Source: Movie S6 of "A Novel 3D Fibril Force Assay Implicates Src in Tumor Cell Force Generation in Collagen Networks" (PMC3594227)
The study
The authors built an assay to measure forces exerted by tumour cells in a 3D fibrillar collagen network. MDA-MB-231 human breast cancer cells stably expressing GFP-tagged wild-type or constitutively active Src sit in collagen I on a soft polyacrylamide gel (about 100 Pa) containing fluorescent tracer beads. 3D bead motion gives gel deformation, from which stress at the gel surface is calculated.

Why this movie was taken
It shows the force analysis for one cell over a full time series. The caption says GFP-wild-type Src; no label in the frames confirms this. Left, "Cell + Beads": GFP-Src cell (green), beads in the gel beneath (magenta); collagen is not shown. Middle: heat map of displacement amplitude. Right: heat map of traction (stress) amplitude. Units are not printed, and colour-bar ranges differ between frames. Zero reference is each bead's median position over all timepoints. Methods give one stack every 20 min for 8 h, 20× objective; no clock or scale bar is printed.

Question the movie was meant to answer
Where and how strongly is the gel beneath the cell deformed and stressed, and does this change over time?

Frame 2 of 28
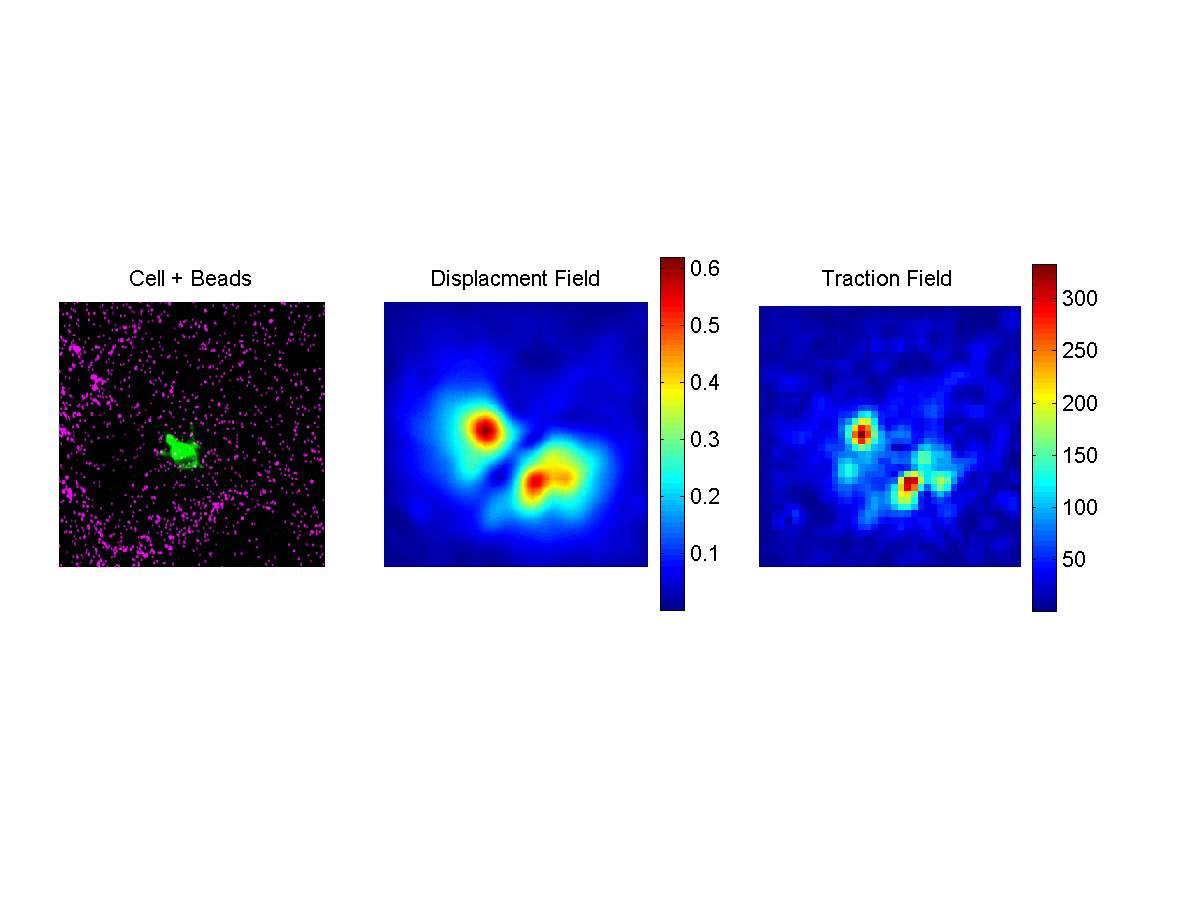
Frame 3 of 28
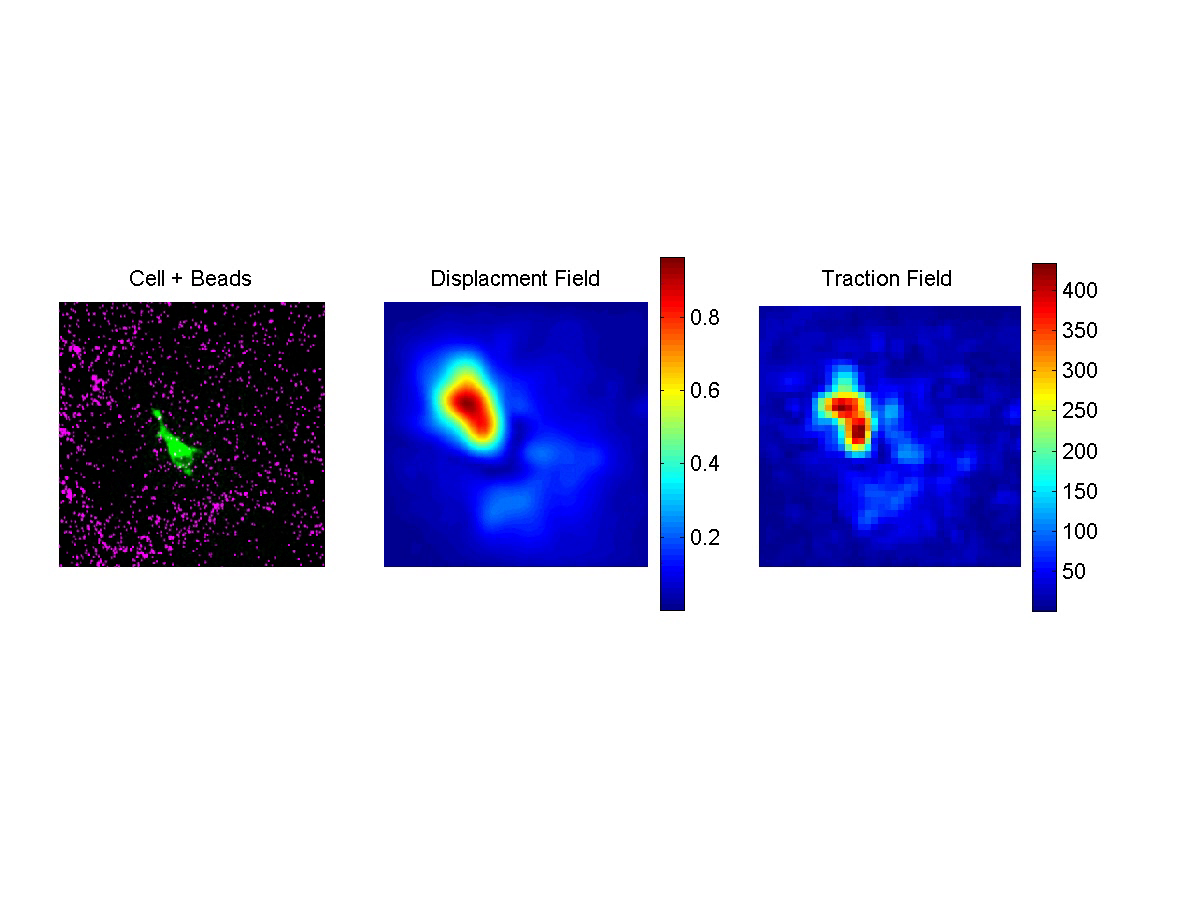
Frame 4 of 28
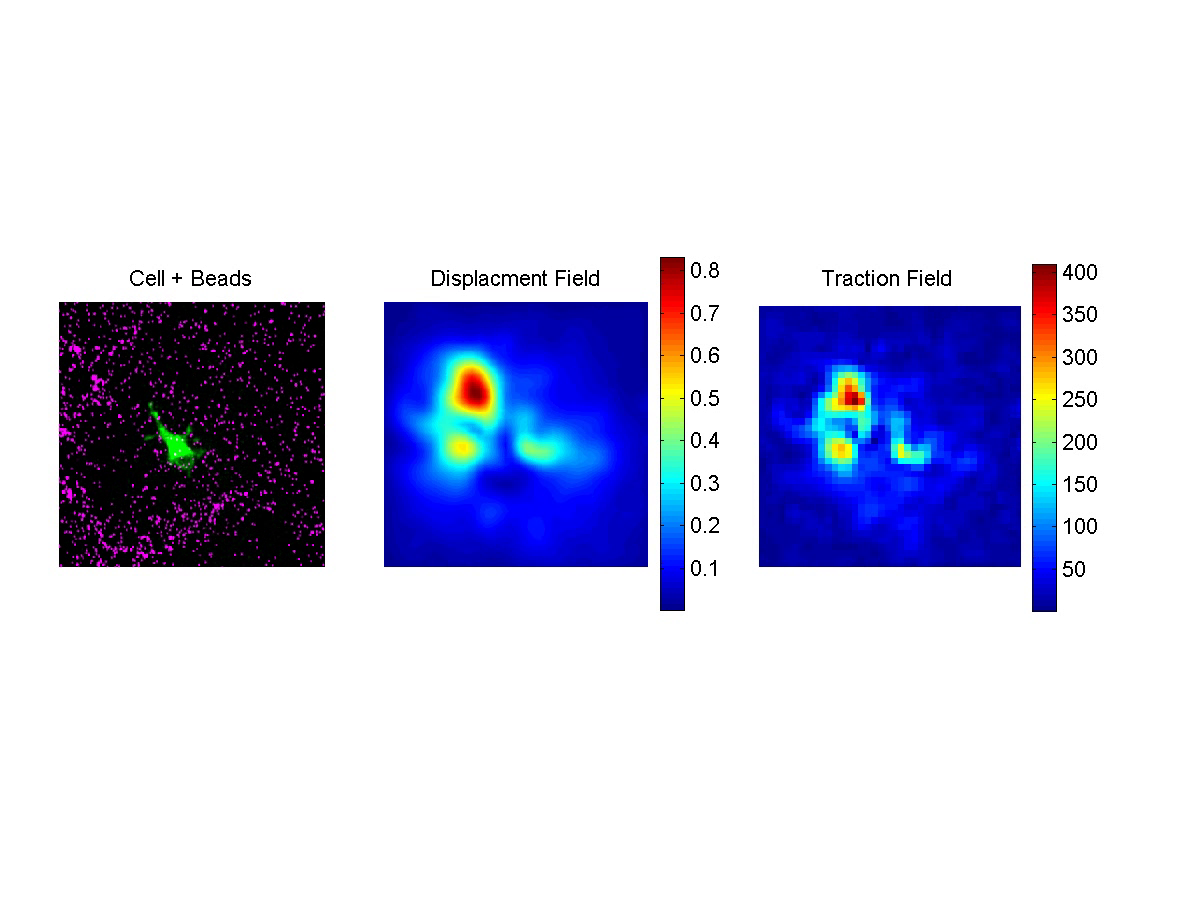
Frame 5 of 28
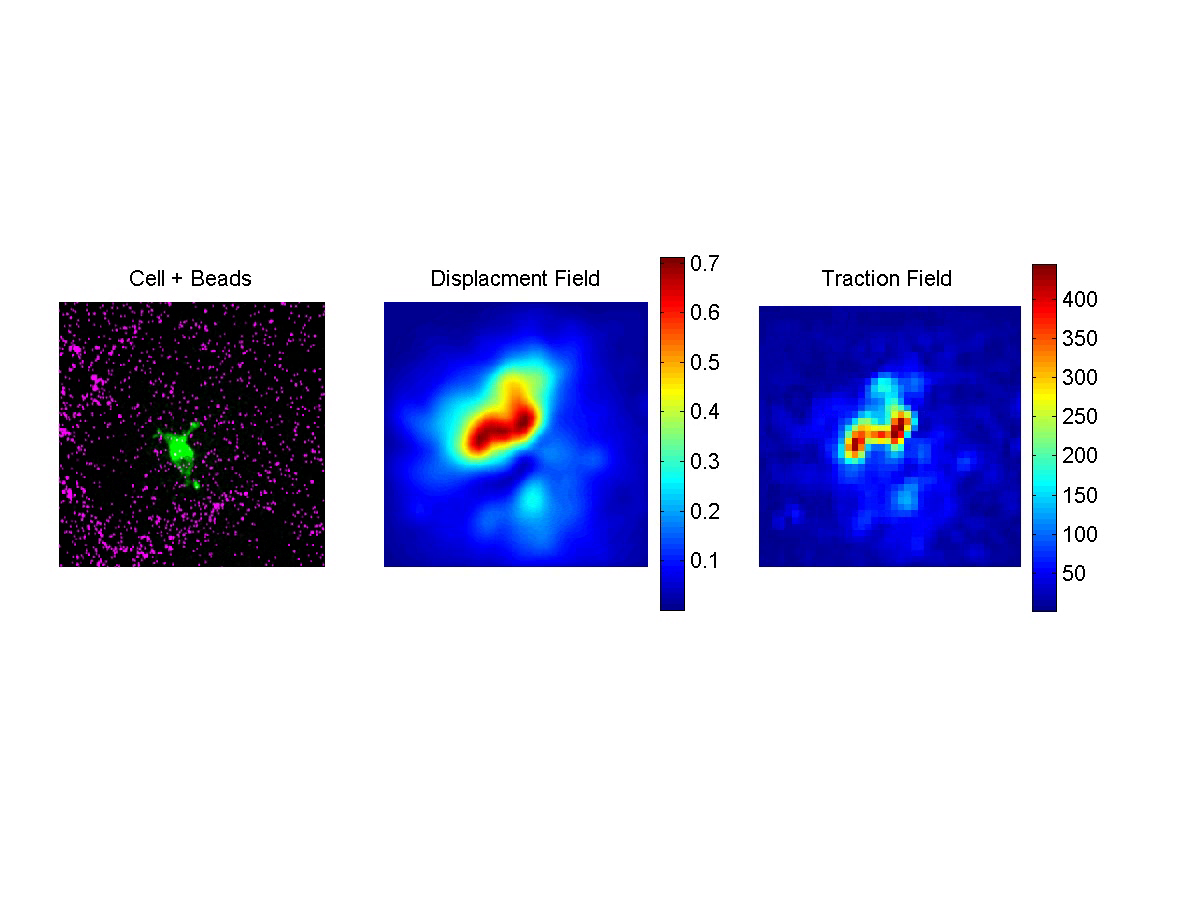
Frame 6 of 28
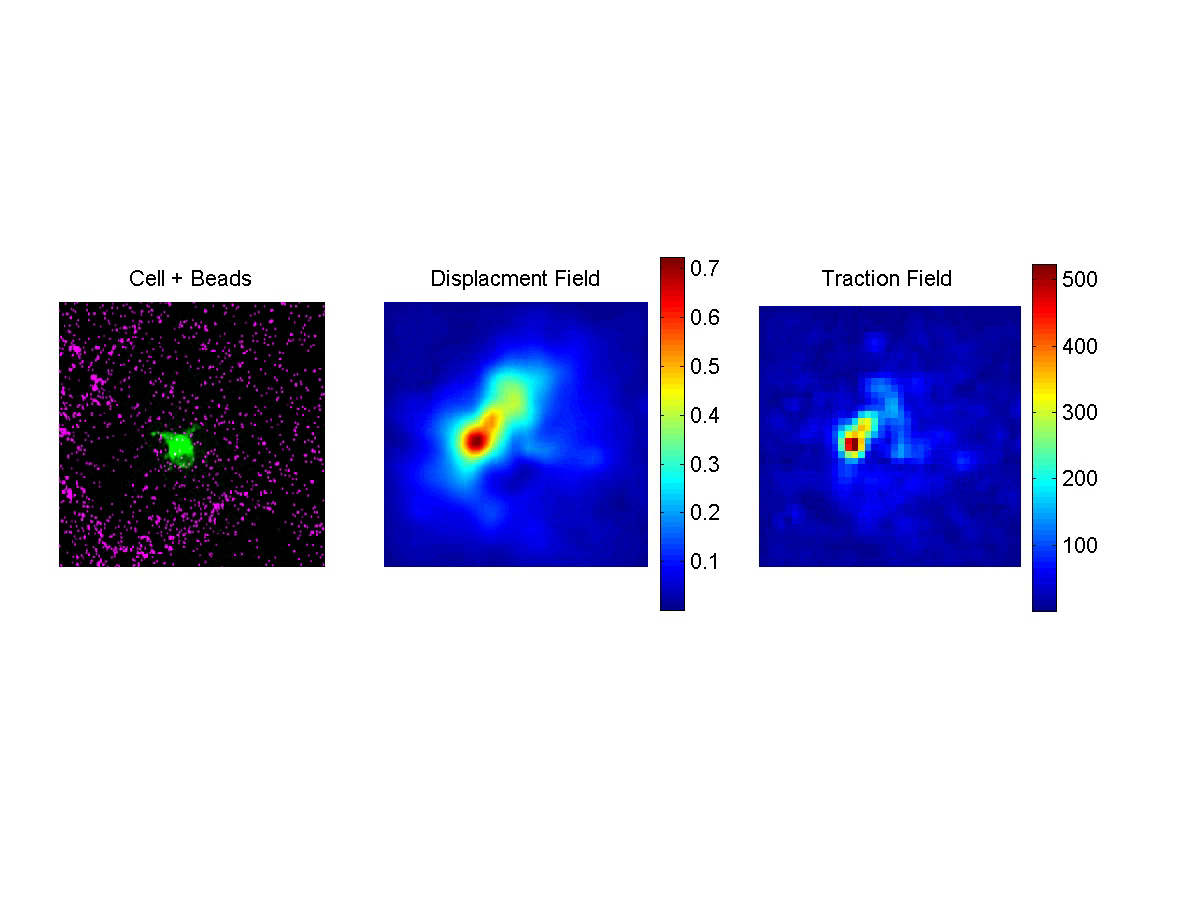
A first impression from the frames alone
Load hops among a few nearly fixed stations throughout the movie, not only late. Seen: peaks keep returning to a small set of places. Beside the front: frames 2, 12, 13, 15-17, 19, 22, 23, 25, 26. A neighbouring spot slightly toward the flank: 5-7, 11, 18, with 28 between the two. Across the front: 5, 10, 19, 20, 24, 26. Near flank: 16, 20, 23, 26, 27, with less exact matches in 4 and 8. Distal front: 1, 3, 4, 8, 9, 14. Processes meanwhile grow and retract in many shapes. Inference: force sites may be set by a sparse network of collagen anchors to the gel, with adhesions switching which anchor is loaded. The front seems to use two adjacent anchors alternately. Most of the spatial pattern might then be a matrix property and the temporal pattern a cell property.

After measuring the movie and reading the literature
Gel load keeps returning to same spots
Under one barely moving breast cancer cell, the places where the gel was most stressed kept recurring at a few spots, most often at the base of the cell's front (24 of 28 frames), but some spots were used only early or only late, and whether collagen anchors or the steady shape of the cell fixes them was not tested.

What is missing comes first. No unloaded reference, no linked-versus-unlinked collagen and no traced fibre exists in these files, so the proposed cause, collagen anchors, is untested.

What is seen is recurrence in one cell. The soma wanders only about 2.5 pixels (SD) while thin processes come and go. After turning the maps into numbers, a stress peak lies in the front region in 24 of 28 frames, across the front in 9, and on one flank block in 8. The title overreaches: only the front and across-front are used both early and late. The distal site is early and spread over 20 pixels, the flank spot appears from frame 16, and the rear is mostly late.

Chance and processing do not easily explain this. Top peaks at least four frames apart coincide 14% of the time, against 3% for peaks scattered on the cell's own outline. With the real beads, median reference and grid, 0 of 360 random-load simulations reached the observed value, while fixed sites did at the top-peak level. But simulated loads did not persist between frames, and the simulated maps were less low-dimensional than the real ones. Recurrence is tighter in the image frame than in the soma frame at 3 pixels, though not at 12.

Two parts weaken. The 'two front anchors' sit one grid step apart and cannot be separated. And zero is each bead's median position, so release can look like load. My bead tracking does not settle the sign: in the companion movie 16 of 77 strong site-frames had a significant direction, all inward, but in S6 itself the count was 28 inward to 13 outward, and the companion amplitudes were hardly frame-specific.

Cell or matrix? The front is under the cell in 28 of 28 frames. Distal, rear and also flank stress rise as the cell edge nears, which suits cell geometry. Against that, the flank is loaded with the visible edge 8-20 pixels away, and distal is loaded in frame 14 without a nearby process. Collagen is not brighter at any of six sites. Fibre transmission is the paper's premise, not something shown here.

Movie S7, the only other force movie, recurs too, but by dwelling. The passages read do not report recurrence; Fig. 7 was not viewed. PMC3316584 already reports fluctuating local force in these cells. What remains is a modest pattern in one cell.

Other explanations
1. Cell geometry alone (steady corners, process base, returning processes). For: cell barely moves, front under it 28 of 28, three sites including flank rise with cell proximity; my null did not model persistent processes. Against: poorer recurrence in the soma frame at 3 px, off-cell flank load. About 40% as the whole account.
2. Sampling or grid artefact. For: front spots one grid step apart, weak lattice phasing; simulated maps differ in SVD share. Against: 0 of 360 random runs, no bead coincidence. About 10% for recurrence, 60% for the two discrete front anchors.
3. Median reference: steady load reads zero and release reads as load. The front exceeds 0.3 in 23 of 28 frames and never falls below 0.17, hard to reconcile with one-signed load along one axis about a median; this is inference from an amplitude map. S6 directions are mixed. About 60% that some front 'loads' are releases. It changes what a hop means more than where it happens.
4. Collagen anchors set the sites (the reader). For: off-cell flank. Against: no collagen enrichment, flank load rises as the cell nears. About 25% as a major contributor.

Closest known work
Nearest opened: PMC3316584 (3D Traction Forces in Cancer Cell Invasion, 2012; passages). Same: single MDA-MB-231 cells in collagen, total strain energy fluctuating by about 50%, patterned local energy that shifts before turns. Differs: no recurrence of fixed sites in the passages read, and a cytochalasin D reference. What is left as new: site recurrence across 28 frames in one cell.
Not opened, abstracts only: PMC4643399 (fibril architecture governs adhesion stability), PMC2764386 (protrusion and matrix contraction in fibroblasts), PMC12494029 (oscillating traction at individual adhesions on pillars).

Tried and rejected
First forward null was noise-dominated (about 720 peaks) and was replaced. Direct S4-S6 scaling failed and was replaced by cell-based, then bead-based registration. Bead-site sampling not supported. S4 front vectors unreliable, green overlies beads. Frame specificity of S4 tracking was poor. Collagen enrichment absent. Alternation of two front anchors could not be tested.

